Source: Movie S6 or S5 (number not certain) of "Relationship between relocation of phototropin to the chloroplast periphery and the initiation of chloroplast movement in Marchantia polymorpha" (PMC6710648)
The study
The authors use the liverwort Marchantia polymorpha to study chloroplast positioning and the blue-light receptor kinase phototropin in cells of gemmae freshly taken from the gemma cup (0-day-old) and of gemmalings cultured for 1 day.

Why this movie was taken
It is one of six time-lapse recordings testing three light or temperature conditions at the two ages. Plants (apparently wild-type Tak-1) were held in a hydrogel on a temperature-regulated inverted microscope. The single grey panel is a transmitted-light view under red observation light; there is no fluorescent marker. The white circle marks the area irradiated with a blue-light microbeam. The beam was weak (1 W/m2) at 22°C, strong (10 W/m2) at 22°C, or weak at 5°C. Which condition and age this file shows is not labelled; file order suggests a 1-day-old gemmaling under strong light at 22°C or weak light at 5°C, but this is unsure. The bar is probably 10 µm, as in the matching figure. Frame interval is not given.

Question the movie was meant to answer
Do chloroplasts in and around the irradiated circle change position over time, and if so, how?

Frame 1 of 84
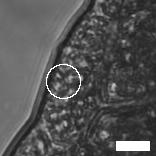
The cells along the margin of this Marchantia gemma or gemmaling are packed with chloroplasts, which they can reposition to match the light. From other work, blue light excites the LOV domains of phototropin, present at the plasma membrane, in the cytosol and at the chloroplast periphery (PMC9802274). In other land plants, short actin filaments between chloroplast and plasma membrane, which need CHUP1, then drive the organelle along that membrane (PMC4853393). Weak light normally draws chloroplasts in for photosynthesis, while strong light drives them away, limiting photodamage. In the cold, activated phototropin decays more slowly, so even weak light can trigger avoidance.

The microbeam, about 10 µm wide if the bar is 10 µm, tests which response this cell chooses. In companion recordings where chloroplasts are well separated, each one looks like a bright core with a dark rim, probably because the organelle acts as a small lens. The bright spots here, a few micrometres apart, are therefore probably mostly chloroplast cores rather than gaps between chloroplasts.

At this starting point the target, against the outer wall of a marginal cell, holds several such spots, packed much as in the cytoplasm around it, with no clearing or crowding. Deeper tissue is darker, probably because more cell layers absorb light there. One frame cannot reveal movement or identify the beam condition.

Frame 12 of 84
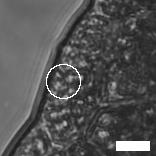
The chloroplasts at the target have neither gathered nor cleared so far. The bright cores in and around the circle keep their arrangement through frame 12; those I can follow in the marginal cell have moved only about 0.3 µm each, with almost no net shift toward or away from the beam.

A response could already be under way by now. In Marchantia gemmalings the start-up steps take less than a minute and most of the delay is the signal travelling at about 0.8 µm per minute (PMC10321007). In the companion recordings that do respond, chloroplasts near the beam have moved about 0.5-1.4 µm by their twelfth frame. If the timing is the same here, this cell is already lagging, though cold, a late beam or an unresponsive cell could each explain it.

Deeper cells, outside the beam, change more: bright patches beside their walls alter shape and brightness while the walls hold still. This probably reflects small, undirected organelle movements, though a slight focus change could contribute. It is not evidence of a response to the beam.

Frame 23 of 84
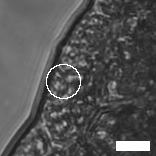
The chloroplasts of the irradiated cell still show no net accumulation or avoidance. Within the target, two neighbouring bright cores partly join and others shift slightly, with no emptied, even cytoplasm as avoidance would leave and no extra cores arriving as accumulation would bring. The chloroplasts just outside also keep their places, so any actin-based pull on them is not strongly biased in one direction, or is very slow.

The clearest rearrangement is in deeper cells beyond an internal wall. In the cell enclosed by the curved wall, a rounded patch against that wall shrinks to a thin rim and small spots, mostly between frames 17 and 19. Just across the wall, the bright patch in the cell corner grows by roughly a third between frames 15 and 23. Chloroplasts or other cytoplasm probably slid into the light path in one cell and out of it in the other, but because both changes are under way together, a slow focus shift could contribute. The accumulation signal in Marchantia spreads at about 0.8 µm per minute (PMC10321007) and, in ferns, stays within the irradiated cell, so these deep changes are probably spontaneous.

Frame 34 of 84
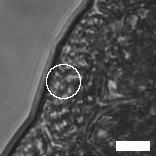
The irradiated marginal cell still holds its chloroplasts in place. The bright cores inside the target keep the same pattern, and those around it show no net step toward or away from the beam by frame 34, when chloroplasts in the responding companion recordings have moved about 1.6-3.3 µm. Probably they remain anchored to the plasma membrane, as CHUP1 and actin do in other plants. Close packing may also leave them little room to move.

Deeper cells continue to change. In the cell enclosed by the curved wall, a small bright spot wavers, then fades around frames 30-32, leaving a thin streak. Across the wall, the corner patch goes on enlarging until about frame 31 and gains a sharper outline, as if the corner were being freed of chloroplasts. In another deep cell farther along the margin, a compact bright patch takes on a rounded outline with a dark rim from about frame 29, probably an organelle coming into focus or moving into view. Organelles are therefore probably not immobilised, but some sharpening may be slow refocusing, and none of these changes is biased toward or away from the beam.

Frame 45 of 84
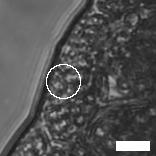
The chloroplasts of the irradiated marginal cell still show no net accumulation or avoidance past the movie's midpoint. The bright cores inside the target keep their arrangement, apart from slight dimming and narrowing, and their average distance from the beam has changed by only about 0.2 µm, within the scatter. An ordinary lag becomes a less likely explanation. Slow cold movement, or a freshly taken gemma whose dormant cells cannot yet respond, would both fit; the unlabelled condition leaves this open.

Several deep structures sharpen together. A thin beaded line just inward of the circle, probably the inner boundary of the marginal cell, becomes continuous. The rimmed body farther along the margin gains a more complete outline, and from about frames 39-41 a round body with a bright core and dark rim becomes distinct beside the corner patch, looking like a chloroplast. Meanwhile the outline of the outer margin softens and shifts outward by a fraction of a micrometre, so the focal plane is probably drifting into the tissue. The corner patch fills its notch to make a straight-edged wedge without much gain in area, probably a chloroplast-free cell corner seen more clearly.

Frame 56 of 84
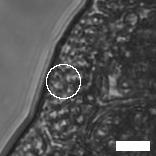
The irradiated marginal cell still holds its chloroplasts in place through frame 56. The bright cores inside the target blur or dim a little, most clearly the one nearest the outer wall, but keep their arrangement, and the chloroplasts just outside neither crowd inward nor back away. A directed response would add small steps into a net displacement, and none has built up. Any phototropin signal from the beam is therefore probably not producing an effective, one-sided pull on these chloroplasts, although very slow movement in the cold remains possible.

In the deeper cell, the wedge in the wall corner enlarges only slightly, and the probable chloroplast beside it stays put, so that local rearrangement has largely settled. The rimmed body farther along the margin also keeps its place. In the cell enclosed by the curved wall, small bright spots appear from about frame 47. Most waver and change shape, as expected if cytoplasm or organelles jostle locally, though slow refocusing may contribute. One small spot largely persists, but nothing there travels toward or away from the beam.

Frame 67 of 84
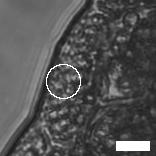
The irradiated marginal cell still shows no directed chloroplast movement. Within the target the bright cores have lost contrast and the inward one has broken up slightly, while the core deepest in the circle stays distinct; their positions hardly change. Chloroplasts just outside do not step inward or back away. With about four-fifths of the movie past, an ordinary lag looks still less likely, though very slow movement, as in the cold, could escape notice.

In the cell enclosed by the curved wall, cytoplasm or organelles keep rearranging. The thin bright streak along the wall broadens into a spindle from about frame 60, probably because contents shift beside the wall, the wall itself comes into focus, or both. Small spots deeper inside fade, reappear and regroup. Across the wall, the wedge keeps its straight edges and extends slightly along the wall. The probable chloroplast beside it flattens a little at its core, which a small tilt or refocusing could also produce. None of this is organised around the beam.

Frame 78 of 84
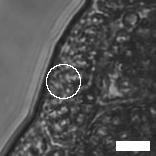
The irradiated marginal cell still keeps its chloroplasts in place near the movie's end. Inside the target the pattern turns finer and slightly more streaky, but the deepest core persists and no cleared area or crowd of chloroplasts develops. Chloroplasts just outside also hold their spacing. The whole marginal cytoplasm has crept about 0.7 µm toward the outer wall since the start, in the target and around it alike, so this is probably slight swelling, growth or tilt rather than a response to the beam. If the beam has been on, phototropin signalling has produced no visible net transport here. Weak signalling, poor coupling to actin or cold-slowed movement could each explain that, and this movie cannot separate them.

In the cell enclosed by the curved wall, the spindle narrows to a thin streak by frame 69 and then follows the wall as a longer, curved line, probably partly the cell's edge coming into focus. Small spots farther inside fade and regroup, probably as organelles jostle. Across the wall the wedge remains, while the core of the probable chloroplast becomes rounder again, so its flattening was more likely slight refocusing or wobble than a lasting change.

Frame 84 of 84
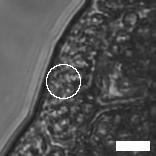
The irradiated marginal cell ends the movie with its chloroplasts still in place, showing neither accumulation nor avoidance. The bright cores around the beam end, on average, within about 0.3 µm of their starting distance from it; in the companion recordings that respond, the average is about 2-4 µm. Inside the target the streaky pattern breaks back into small spots by frame 84, but contrast stays lower than at the start, so that loss is lasting. It probably comes largely from the margin going out of focus. Phototropin may have been activated without producing a one-sided actin pull, or any movement was too slow to register. This fits a freshly taken gemma better than a responsive gemmaling, since chloroplast relocation in Marchantia appears as phototropin shifts from the cytosol to the chloroplast periphery after culture begins (PMC9802274), but the movie does not identify age or beam condition.

In the cell enclosed by the curved wall, one bright spot flickers and fades by frame 84 and another flattens into a streak, probably as organelles keep jostling. The curved line beside the wall grows continuous and sharper while the outline across the wall stays parallel to it, as expected for a cell edge in focus.

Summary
Marchantia cells adjust light capture by moving chloroplasts along the plasma membrane. From other work, blue light activates phototropin, which biases short actin filaments at the chloroplast edge, so weak light attracts chloroplasts, while strong light, or weak light in the cold, repels them. Here the targeted marginal cell showed no accumulation or avoidance through frame 84. Its bright spots, probably mostly chloroplast cores, kept their broad layout, apart from a shared creep of about 0.7 µm toward the outer wall. The target's texture became lastingly finer and lower in contrast, while the outer margin's outline softened and deep outlines sharpened, so the focal plane probably drifted into the tissue.

Deeper cells changed more. A bright patch in a cell corner enlarged mainly between frames 15 and 31 and became a straight-edged wedge by frame 45, probably a corner free of chloroplasts. In the cell enclosed by the curved wall, small spots rearranged until the end. Frame numbers are the only times available; a later study from the same laboratory imaged this response once a minute (PMC10321007), so the movie may span about 84 minutes.

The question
Yes, within limits: chloroplasts in and around the circle did not move directionally. Spots followed in the marginal cell ended on average 0.25 ± 0.15 µm (mean ± SEM) nearer the beam, a shift not clearly different from none. The same tracking in three companion recordings finds chloroplasts moving about 2 µm toward the beam in one and about 2.5 and 4 µm away in two, so a response of that size would have been seen. The other two companion recordings, also made at the margin, show little net movement, like this one. This suggests that the three unresponsive recordings come from the freshly taken gemmae, whose cells are described as dormant and whose phototropin is still at the plasma membrane and in the cytosol (PMC9802274). That is an inference: age, light and temperature are not labelled here. Individual chloroplasts are not cleanly resolved, so a movement of a few tenths of a micrometre could be missed.

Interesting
1. The corner wedge in the neighbouring deeper cell persists to the end. Chloroplasts may have left that wall, spontaneously or in response to scattered blue light, or the drifting focus may have revealed an existing clear corner. I am moderately sure of the change, unsure of the cause. Track chlorophyll fluorescence in z-stacks with the beam on, off and in a phototropin mutant.

2. A rounded body with a sharp rim, roughly 4-5 µm wide, emerges deeper in the thallus margin from about frame 29 and stays put through frame 84. It could be a chloroplast, a vacuole or a small oil body; it may only have come into focus. Identity is uncertain. Take z-stacks with chlorophyll autofluorescence and a lipid dye.

3. The target loses contrast late in the movie, while the marginal cytoplasm beyond it changes less. Focus drift at a sloping margin could do this, but chloroplasts in the beam might also rotate or change depth without moving sideways. Confidence is low. Compare z-stacks of irradiated and unirradiated marginal cells over time.

